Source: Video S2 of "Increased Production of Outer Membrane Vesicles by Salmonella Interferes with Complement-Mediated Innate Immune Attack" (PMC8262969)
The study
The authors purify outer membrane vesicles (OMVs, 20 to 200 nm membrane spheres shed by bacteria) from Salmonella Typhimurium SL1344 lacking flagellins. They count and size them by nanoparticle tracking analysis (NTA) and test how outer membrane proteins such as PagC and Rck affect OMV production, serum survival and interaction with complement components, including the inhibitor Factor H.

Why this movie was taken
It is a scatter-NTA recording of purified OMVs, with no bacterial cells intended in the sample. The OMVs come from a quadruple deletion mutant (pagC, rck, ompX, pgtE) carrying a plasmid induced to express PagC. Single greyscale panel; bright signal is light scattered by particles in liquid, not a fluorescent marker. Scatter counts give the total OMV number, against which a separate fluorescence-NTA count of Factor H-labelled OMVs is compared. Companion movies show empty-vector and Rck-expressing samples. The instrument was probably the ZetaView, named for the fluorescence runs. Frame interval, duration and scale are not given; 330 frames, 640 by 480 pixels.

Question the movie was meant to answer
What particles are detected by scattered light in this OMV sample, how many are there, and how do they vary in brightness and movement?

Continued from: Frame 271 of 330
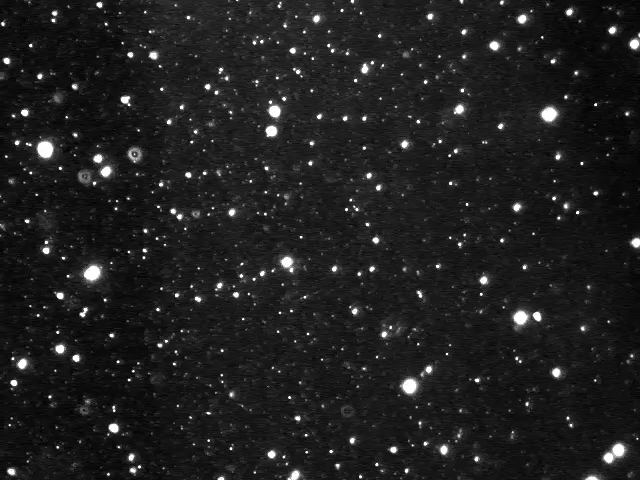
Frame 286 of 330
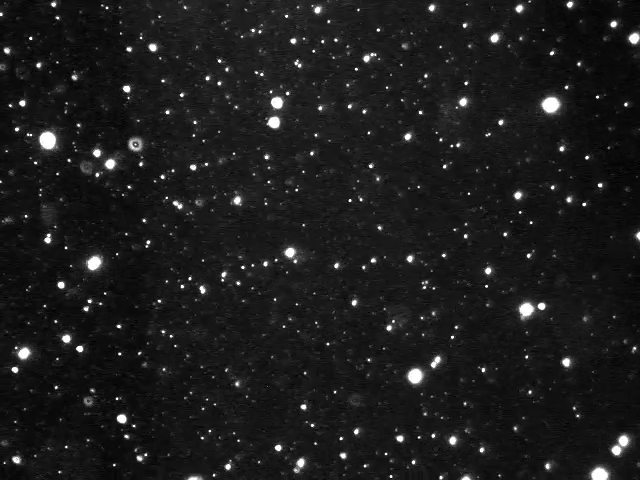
The vesicles again ride weak sheared flow, creeping together through frame 285 and then moving nearly twice as far by 286, pattern intact. This tenth mid-block jump still fits a recording gap, with larger sideways drift lower in the field; the flow also brings a bright body further in at the lower edge.

The gap tests this volume's pairs. Two bright left-hand neighbours spread slightly apart, so they were probably independent. The bright lower-right pair turns and closes slightly, and a small point beside the largest lower-central body now almost touches its brighter neighbour; vesicles can approach like this without binding. The upper-central vertical pair keeps its spacing and tilt, as attached particles or two large, slowly diffusing ones would.

Depth changes are opposite: one left-hand ring brightens early in the creep, while its neighbour and a lower-central ring fade. Fewer faint points remain in the central haze than at the block's start, most of them lost before the gap as the field dims, again more likely from poorer detection than vesicle loss.

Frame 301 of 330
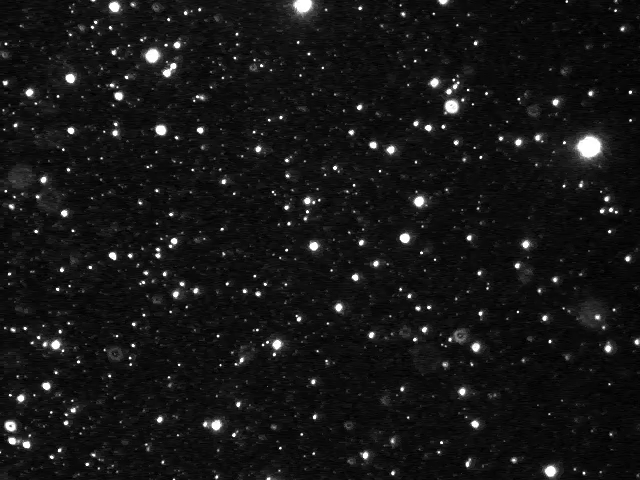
The vesicles keep creeping together in weak sheared flow through frame 299, with slightly more sideways drift lower in the field. Over this stretch, diffusion appears to depend on size: clusters of faint points toward the right rearrange from frame to frame, while the bright lower-right pair and upper-central vertical pair keep their spacing. Small vesicles should diffuse faster, since diffusion rate varies inversely with diameter, so the steady bright pairs could be attached or simply large and slow. The prominent left-hand ring dims, probably as that particle moves further from focus.

Between frames 299 and 301 every particle is replaced, the tenth scheduled change, bringing the recording to the predicted eleventh position. The vesicles are again mostly dispersed, with one glaring right-hand body, probably an aggregate or debris, whose halo may mask neighbours. Small bright points crowd above a ringed scatterer near it; only later motion can test binding. Central haze is gone and faint points are again denser toward the left, which still favours position-dependent detection.

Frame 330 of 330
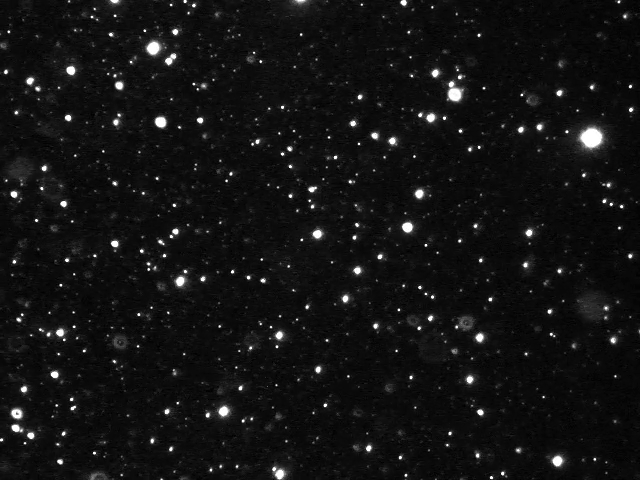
The vesicles finish as they began, dispersed and carried passively by weak sheared flow. They creep together through frame 315, shift nearly twice as far in the step to 316 with the pattern intact, then creep again to the end. The drift is now the slowest of the recording, about 40 percent of its speed at the first position. The jumps have shrunk in step with it, each worth some 20 to 24 frames of drift, as a fixed recording gap would give. Sideways drift remains larger lower in the field.

The gap rearranges several apparent neighbours. The small companion left of the bright lower-left particle moves clearly away. Of the points below the glaring body, one moves off while two draw together. The crowd above the ringed scatterer rearranges, with one point now almost touching it, so these are probably loose neighbours rather than a bound cluster. A nearby pair closes up while one member brightens, which suits diffusion plus a focus change better than binding or growth.

Across eleven probable positions, dense, dispersed vesicles and rare glaring bodies recur, supporting a pooled scatter count. That count may include debris, miss the faintest vesicles, and cannot show Factor H binding.

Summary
*Salmonella* forms OMVs by pinching off outer membrane; once free, they have no motor and move only by Brownian motion and with the surrounding liquid. Here purified vesicles from the quadruple mutant expressing PagC stayed mostly dispersed throughout. Every scatterer was replaced ten times, every 30 frames from 30–31 to 300–301, so the recording probably sampled eleven positions. Within each position, weak sheared flow carried the vesicles slowly together, and halfway through (15–16, 45–46, then every 30 frames to 315–316) a jump kept their pattern intact. Each jump equals about 20 to 24 frames of the local drift, and the empty-vector and Rck scatter movies jump at the same frames, so it is a scheduled recording gap. From the third position to the last the flow slowed by more than 60 percent; its sideways part was strongest in the middle positions, as in both companion movies, so at least part of this pattern belongs to the chamber. Diffusion hidden by the gaps separated many apparent pairs, brought others together and moved particles in and out of focus. No progressive clumping was visible. The movie shows neither vesicle release nor PagC activity, only the suspension that bacteria left behind.

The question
Partly answered. At each position roughly 400 to 500 scatterers could be followed for 15 frames, beside many fainter points, with rare glaring bodies (frames 31, 91, 121, 211, 301). Most are probably OMVs, but scatter cannot exclude debris, aggregates or a leftover bacterium. Brightness varies widely, reflecting particle size, composition and depth: some particles brighten or fade as focus changes (121–136, 181–196). All ride shared flow; with that removed, fainter trackable scatterers spread between two and three times as fast as the brightest, as smaller vesicles should. Without frame interval, scale or illuminated volume, I cannot give diameters or concentration. The empty-vector and Rck movies show fewer detectable scatterers, but unknown dilutions and settings mean this is not evidence that PagC raised output. The movie cannot show Factor H binding.

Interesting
1. Most close pairs are probably chance neighbours. Well-resolved neighbours away from the glaring bodies are no commoner than random scatter predicts, and they move apart as freely as distant ones. A few touching doublets stay in contact across a gap (the upper-left pair, 241–256) while others part (the lobed body, 181–196), so a small minority may be joined, perhaps through surface proteins or lipopolysaccharide. Moderate confidence that joining is rare, low that it occurs, because touching pairs are poorly resolved. Cryo-electron microscopy and dilution series, with and without PagC, would test it.

2. Rare glaring bodies recur (frames 31, 91, 121, 211, 301). They could be aggregates, lysis debris or residual cells; cells lacking flagellins would not swim. I am confident that they recur, but not of their identity. Refiltration, plating and electron microscopy would distinguish these, and DNA staining could help reveal cells.

3. Faint vesicles are probably undercounted, which could bias the fraction scored as Factor H-bound. Visible faint points vary with position and background (271), and fall by about a quarter during the first half of each position while the whole field dims, then recover at the next; grainier opening frames may account for part of this. The field is also crowded: another ZetaView study diluted to 50–200 particles per frame [PMC11080698]. Moderate confidence in uneven detection, low in the size of the bias. Sized beads, sensitivity sweeps, further dilution and an independent sizing method would test it.

